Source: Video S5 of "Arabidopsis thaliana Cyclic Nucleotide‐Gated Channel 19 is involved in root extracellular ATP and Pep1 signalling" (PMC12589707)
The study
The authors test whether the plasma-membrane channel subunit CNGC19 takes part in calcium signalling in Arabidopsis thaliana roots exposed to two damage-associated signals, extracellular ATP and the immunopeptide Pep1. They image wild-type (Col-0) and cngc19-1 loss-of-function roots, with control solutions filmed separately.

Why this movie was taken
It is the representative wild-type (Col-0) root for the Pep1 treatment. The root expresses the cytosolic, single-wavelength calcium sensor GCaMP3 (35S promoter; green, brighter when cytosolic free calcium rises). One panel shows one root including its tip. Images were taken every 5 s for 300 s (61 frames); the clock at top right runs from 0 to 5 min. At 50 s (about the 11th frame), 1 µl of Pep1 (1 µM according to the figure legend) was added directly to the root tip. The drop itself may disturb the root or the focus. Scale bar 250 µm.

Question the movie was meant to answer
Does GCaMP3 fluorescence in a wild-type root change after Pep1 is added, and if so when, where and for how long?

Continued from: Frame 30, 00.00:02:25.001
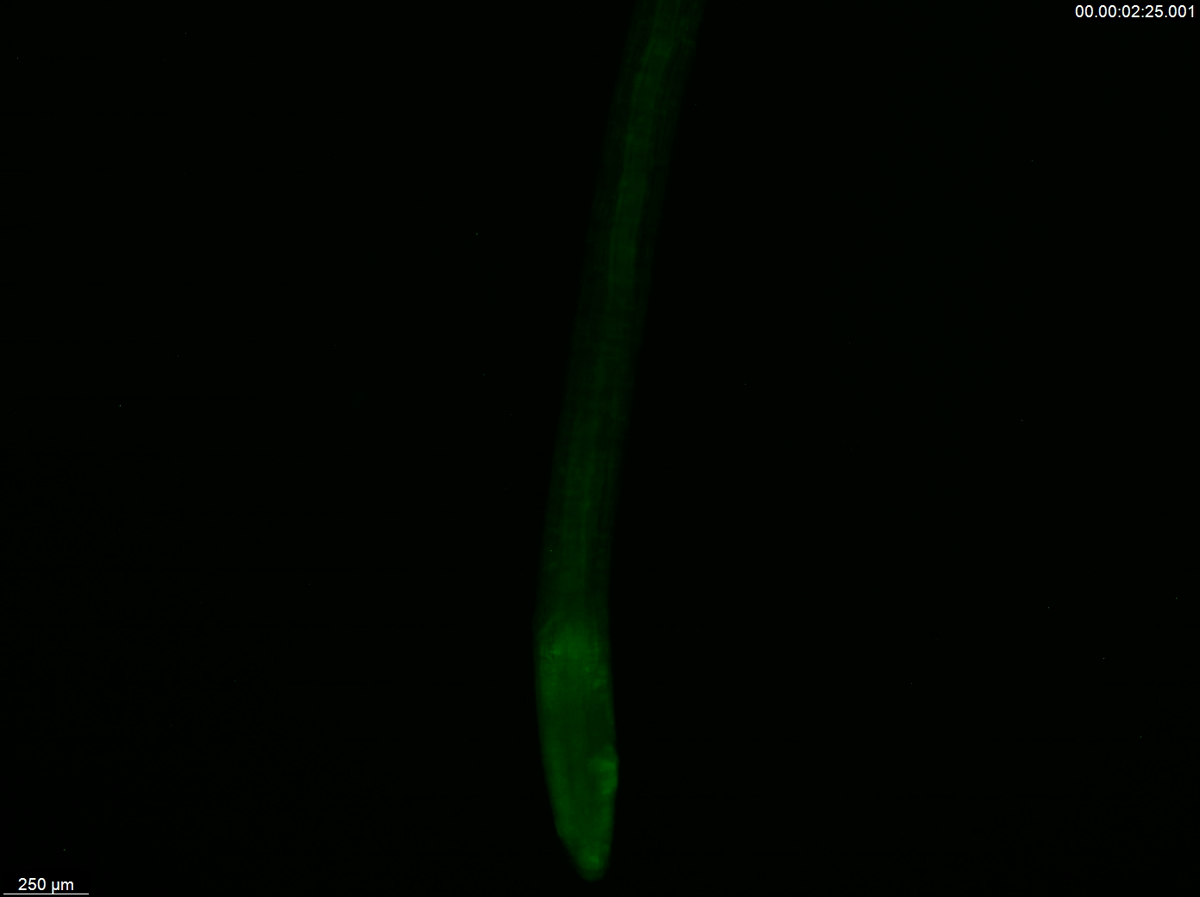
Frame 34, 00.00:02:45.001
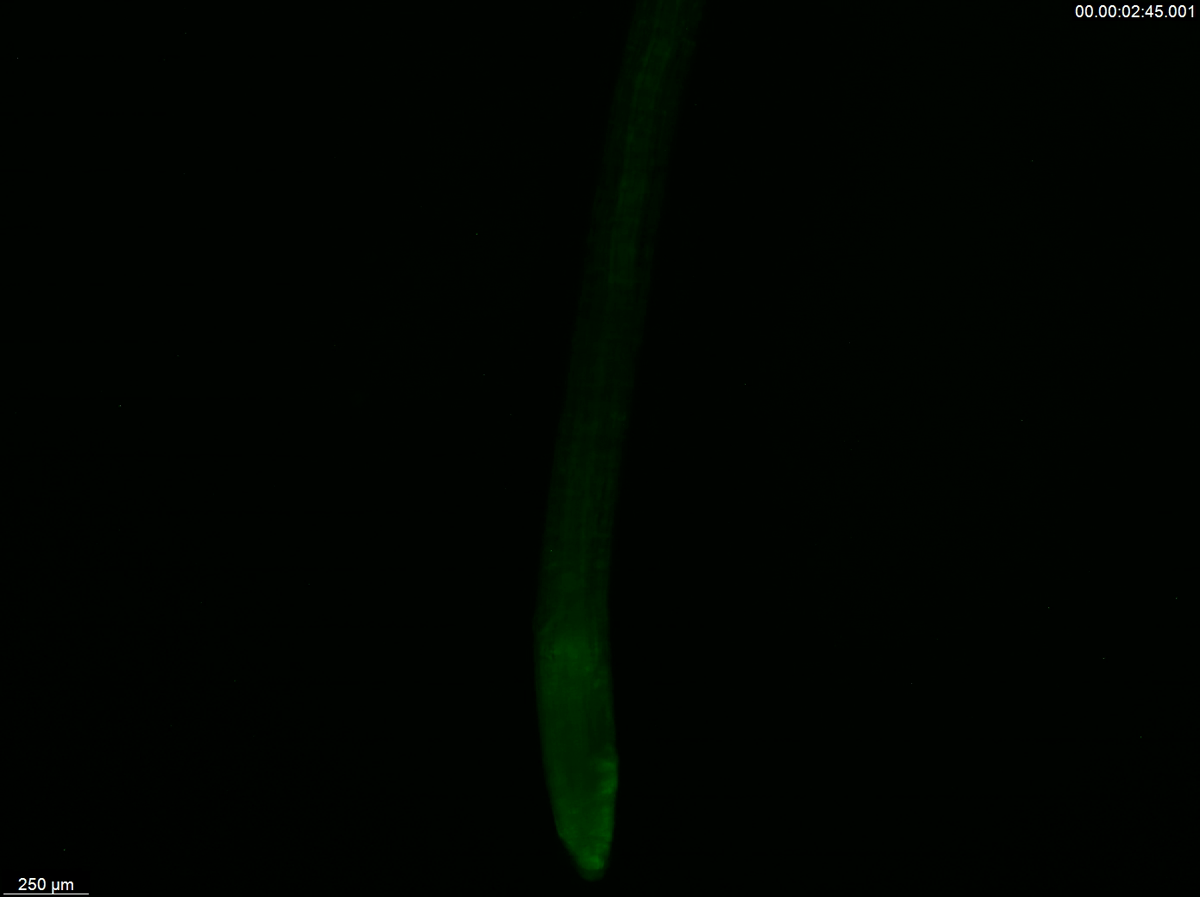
Calcium keeps returning toward rest through the meristem, about 115 s after the drop, while the cap begins a new rise. From 145 to 165 s GCaMP3 fades gradually between about 0.7 and 0.3 mm behind the tip, and the last bright spots near the transition to elongation blur into a weak band. The gradual decline suits pumps and exchangers steadily outpacing a waning entry. The bulge now fades too, by about a quarter, so its probable lateral root cap cells are also recovering.

The cap brightens by more than 10%, and with the flank leading to it now stands out as a bright rim against the dimming interior. Cap calcium had stayed raised since 65-70 s with only a small dip in its brightest cells, so this is a further gain on top of that plateau rather than a fresh start from rest. These are probably columella and outer cap cells, which may be admitting calcium again because they are most directly exposed to Pep1.

The older root loses another fifth, its second rise nearly over.

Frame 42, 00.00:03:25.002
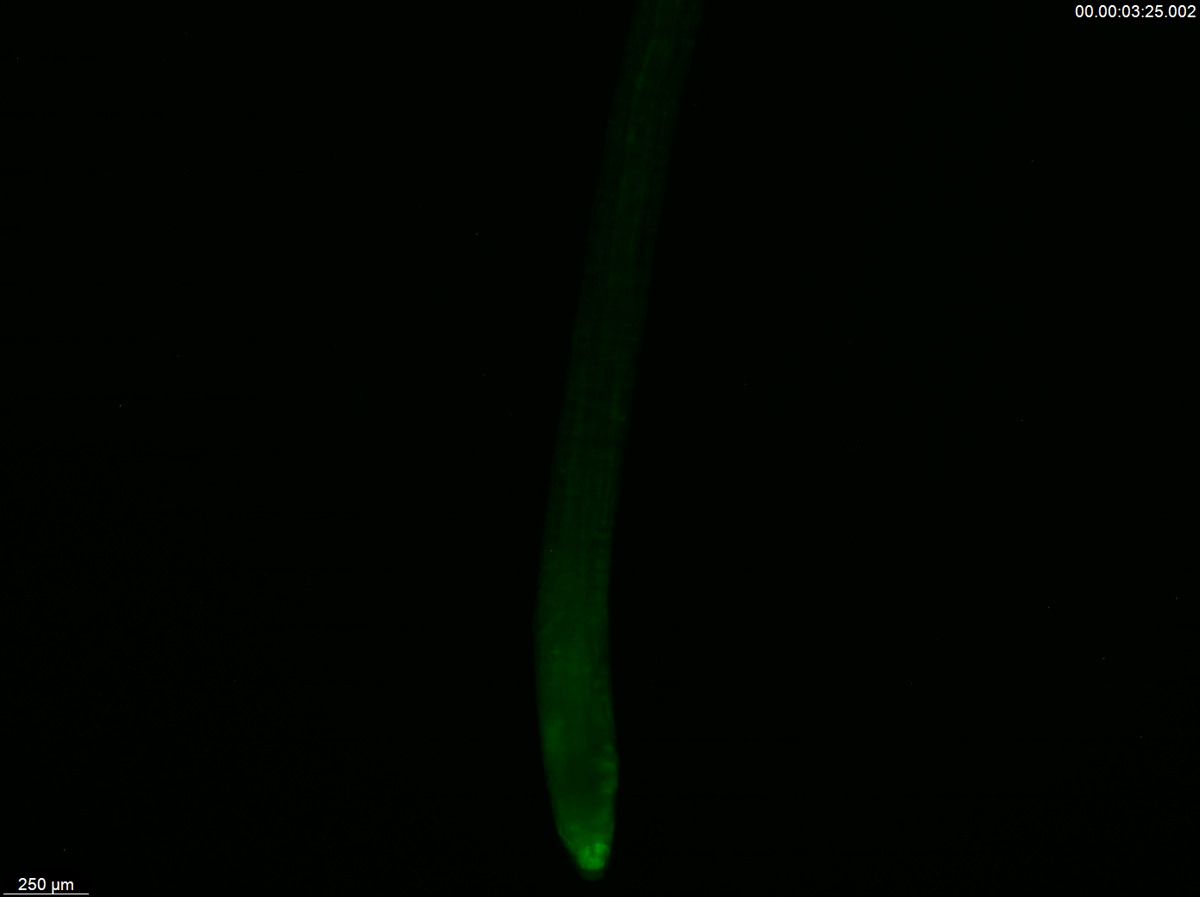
Calcium keeps rising in a compact group of cells at the apex, probably columella, while most of the root completes its recovery, now 155 s after the drop. GCaMP3 there gains about 60% between 165 and 205 s, first in a few separate cells and then across a cluster roughly 40-100 µm behind the tip, now the brightest in the root. The bulge dims slightly and then levels off, and the flank leading from it to the apex hardly changes. That divergence argues against a simple focus gain: some outer cells recover while others admit more calcium.

The band near the transition to elongation fades away, so its first transient is nearly over. On the flank opposite the bulge, about 0.4 mm back, a small patch brightens from about 190-205 s, suggesting renewed entry in meristem or overlying cap cells. Young elongated cells, 0.8-1 mm back, also brighten faintly, though slowly enough that focus could contribute.

Such late, local rises could reflect continuing Pep1 signalling, secondary signals between cells, or spontaneous cap activity; the control is needed to tell.

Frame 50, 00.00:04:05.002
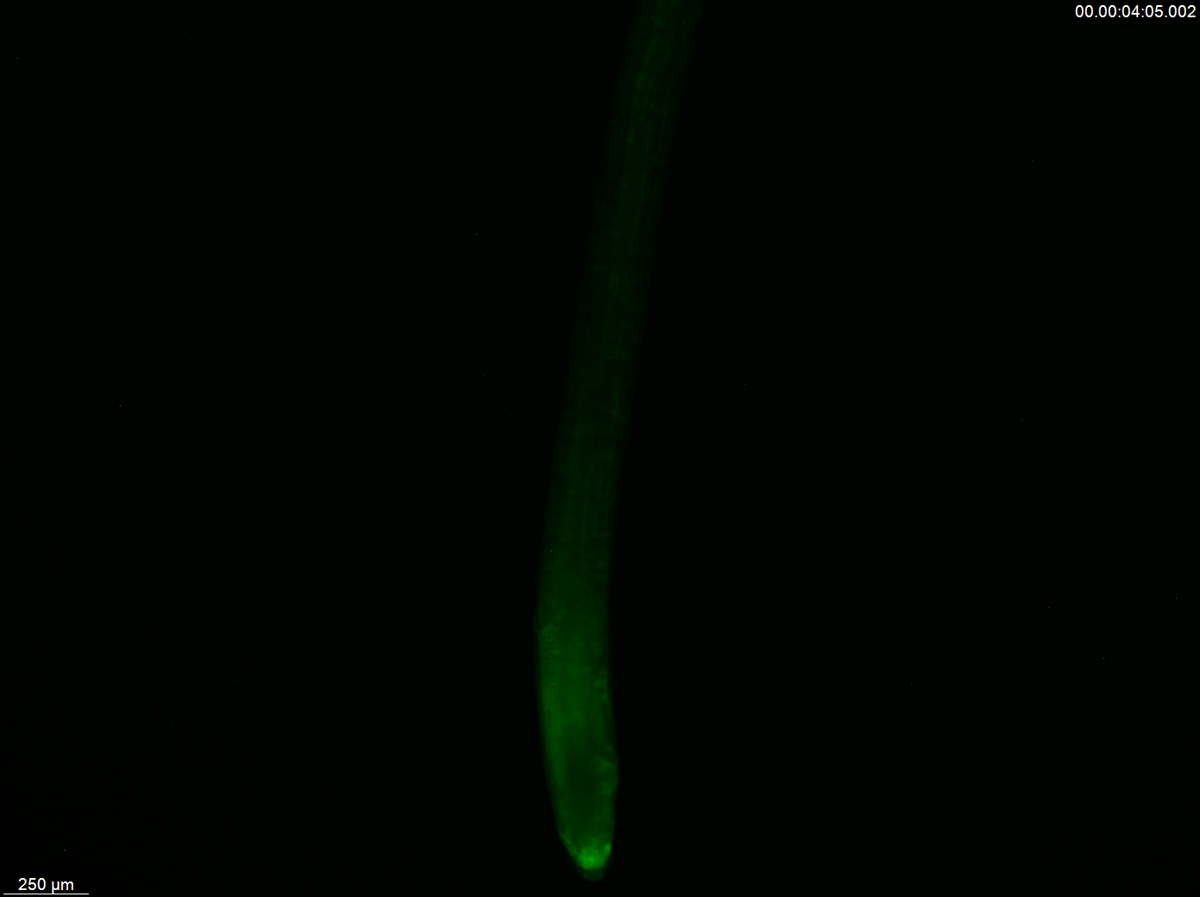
The meristem is entering a second calcium rise, 155-195 s after the drop, just as its first had largely faded. The small patch seen at 205 s on the flank opposite the bulge was its start. From there GCaMP3 brightens shootward along that flank and into central files, reaching about 0.65-0.7 mm behind the tip by 245 s. This spread, under roughly 10 µm per second, runs opposite to the first response, which moved broadly tipward, so a simple repeat of that sequence is unlikely.

Cells near the patch may be recruiting their neighbours, or the cells may be re-entering calcium release or influx as they recover from the first transient, each at its own time. Tissue beside the bulge stays dim, so a general focus gain is a poor explanation, although outlines have sharpened slightly.

The probable columella cluster fills in as one bright group, peaks at about 225-230 s near three times its resting level, and then starts to dim, so removal is beginning to win there. The older root stays level, with no third rise.

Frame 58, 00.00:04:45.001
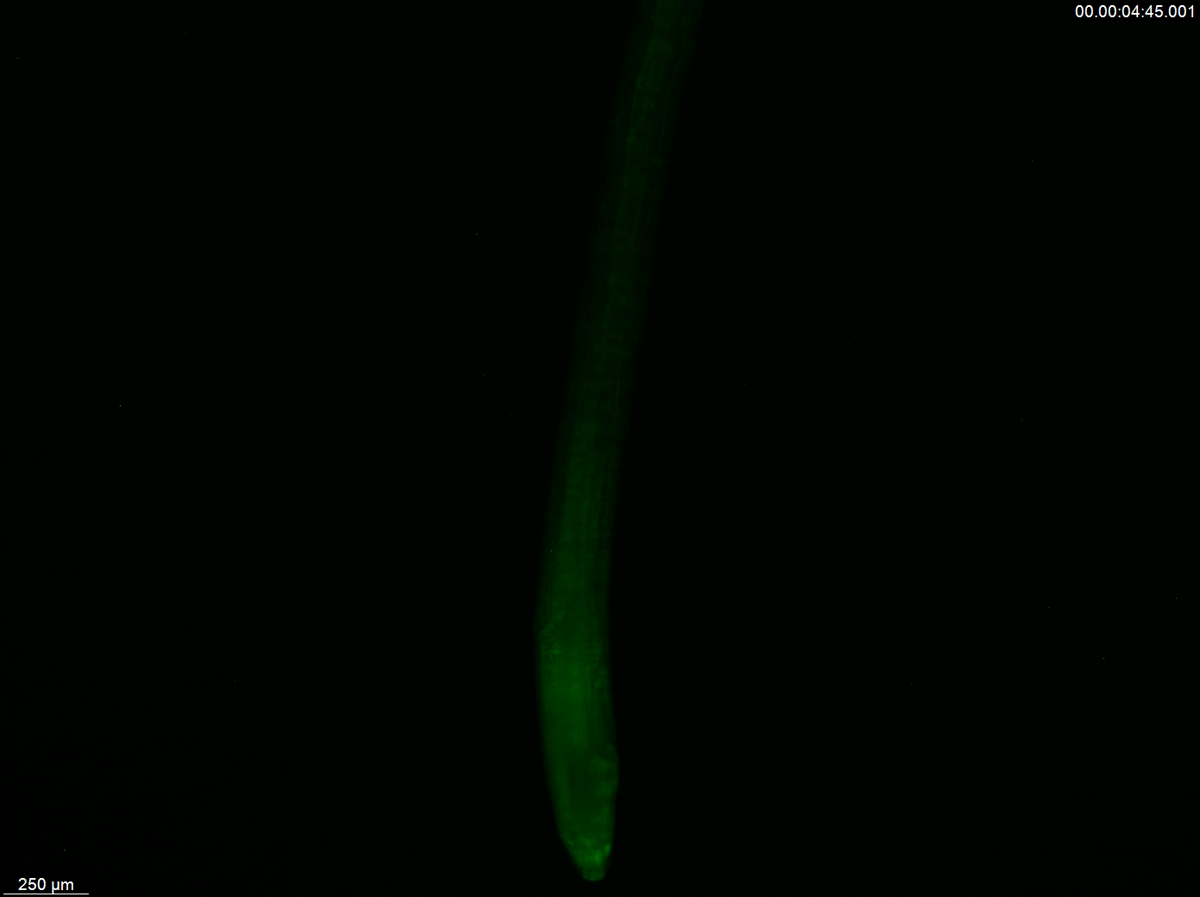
The second calcium rise is passing its peak in the meristem and may be moving into young elongated cells, 195-235 s after the drop. GCaMP3 fades along the flank about 0.25-0.45 mm behind the tip, where this rise began, while the most active tissue settles about 0.5-0.6 mm back. Calcium removal is thus winning first in the cells that rose first, as in the earlier response but in the opposite direction along the root.

Shootward, central files brighten faintly to roughly 1.2 mm behind the tip. These cells had recovered from their first transient, so they may be admitting calcium again, recruited by the meristem or re-excited by lingering Pep1. The gain is far weaker than the first and gradual enough that a focus change could contribute.

The probable columella cluster dims and breaks into a few small spots, suggesting that most of its cells are recovering while individual ones stay active.

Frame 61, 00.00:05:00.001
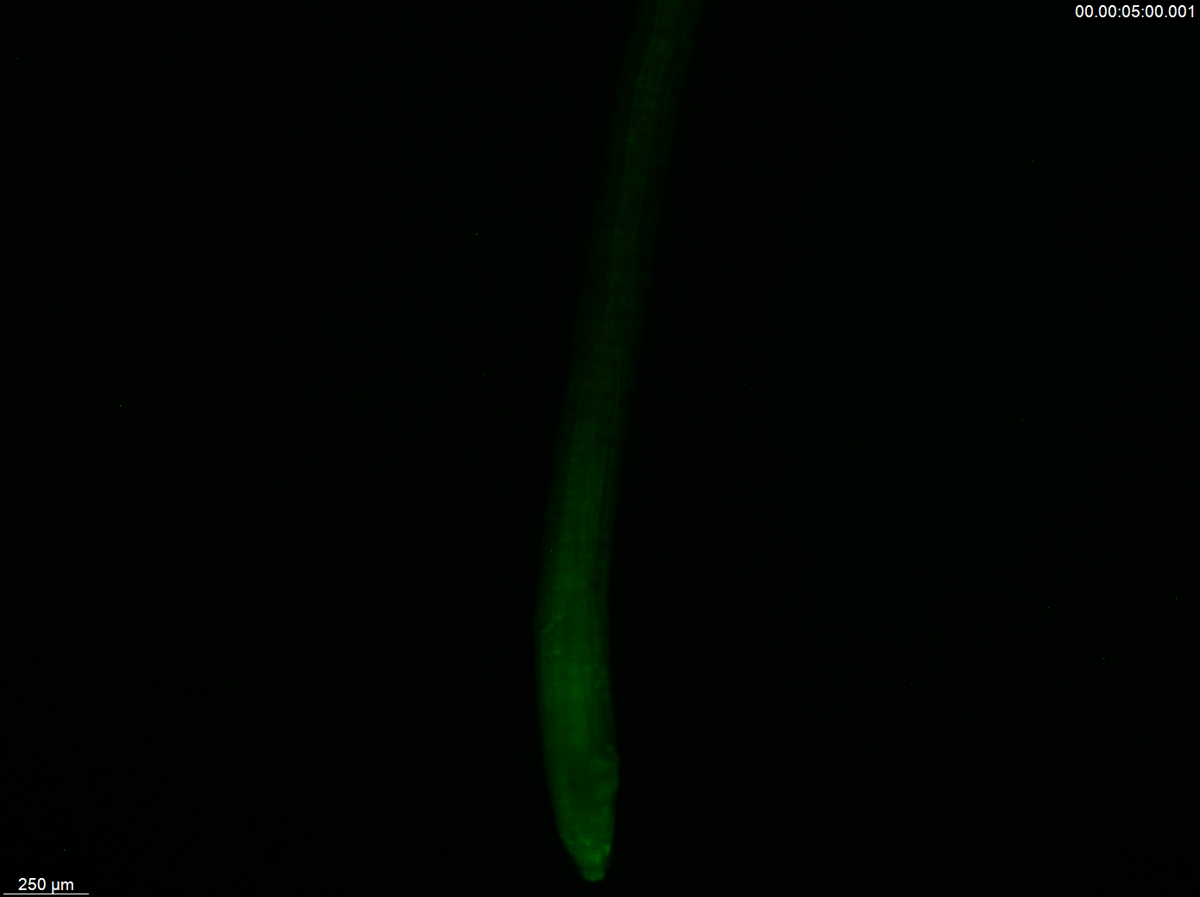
The second calcium rise is now receding in the meristem and continuing weakly into the young elongated cells, up to 250 s after the drop. GCaMP3 fades step by step about 0.45-0.6 mm behind the tip, while central files about 0.75-1 mm back brighten slightly. Because neighbouring zones change in opposite directions in a nearly still root, focus or bleaching alone is an unlikely cause, which strengthens my tentative reading at 285 s. The re-entered zone includes the site that led the first response, so those cells have probably regained the ability to admit calcium. The probable columella cluster dims a little further, with a few spots persisting.

Recording thus ends before full rest: most zones remain about 1.5-2.5 times their starting brightness. This root shows a rise within about 10 s in elongated cells, a second rise there at 85-115 s, a slower, broadly tipward response in the younger zones, then a weaker shootward one. The representative wild-type root given control solution shows a smaller early step and no later waves, so the late phases fit Pep1 signalling better than touch. One root of each kind cannot settle it, and CNGC19's part rests on the comparison with cngc19-1.

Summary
Pep1, normally released by damaged cells, is known from other work to act through PEPR receptors and to raise cytosolic calcium (PMC9176251); pumps and exchangers then clear it. GCaMP3 reports the net balance. This root was quiet until 45 s. The drop at about 50 s shifted the optics. Calcium was probably rising by 55 s, and clearly by 60 s, in elongated cells from about 0.8 mm behind the tip shootward, and by 65 s in a separate cap cluster. The older root recovered to a minimum at about 80 s, then rose a second time along more than a millimetre, peaking at 105-115 s and fading by about 165 s. Meanwhile the response moved slowly and broadly tipward: young elongating cells peaked around 85-105 s, the meristem at 115-130 s and the distal meristem at about 135 s. The cap, raised since 65-70 s, gained further from about 145 s and its probable columella peaked at 225-230 s. From about 190-205 s a second meristem rise spread shootward, strong by 245 s and receding by 300 s, with weak brightening reaching young elongated cells. The root had not fully returned to rest.

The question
Yes, GCaMP3 fluorescence changes after the drop. The baseline (0-45 s) is steady; a rise is probable at 55 s, where optics confound its size, and clear by 60 s in elongated cells. The older root shows two transients, the second about three quarters of the first. Young elongating cells and meristem each respond for about 45-50 s at half height, and a later rise (about 190-300 s) outlasted the recording. The movie answers when and where clearly for this root, but duration only partly. It cannot by itself assign the change to Pep1. The representative wild-type control root shows only an early step, about twofold in its older part, that decays steadily, with no second or travelling rise; this favours Pep1 for the later phases, while touch or wetting may contribute to the first. The representative Pep1-treated cngc19-1 root also shows the fast early rise, so that phase need not require CNGC19. Single roots do not test CNGC19.

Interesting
1. The response moves broadly tipward although the drop was aimed at the tip, with a patch 0.4-0.5 mm back peaking before tissue shootward of it. Younger cells may be less sensitive, slower to receive peptide, or recruited by neighbours. I am confident of the order, not the cause. Labelled Pep1, PEPR reporters and PEPR expression restricted to one zone could separate these, with local application testing recruitment.

2. The older root and the meristem each rise twice, the older root within about 35 s of recovering, the meristem more slowly and then shootward from a flank patch. This could be touch followed by Pep1 in the older root, re-entry after a refractory period, or oscillation under continuing Pep1. I am sure of both second rises and unsure of their meaning. Longer ratiometric imaging of many roots, peptide washout and *pepr1 pepr2* mutants would test it.

3. Cap cells respond early, stay raised, then brighten much more as a cluster that later breaks into spots. Individual cells may fire at different times, or the peptide may persist at the surface; spontaneous activity could contribute. My confidence is high for the late cluster and low for its cell type. Confocal imaging with a columella-specific sensor, alongside control solution, would resolve it.

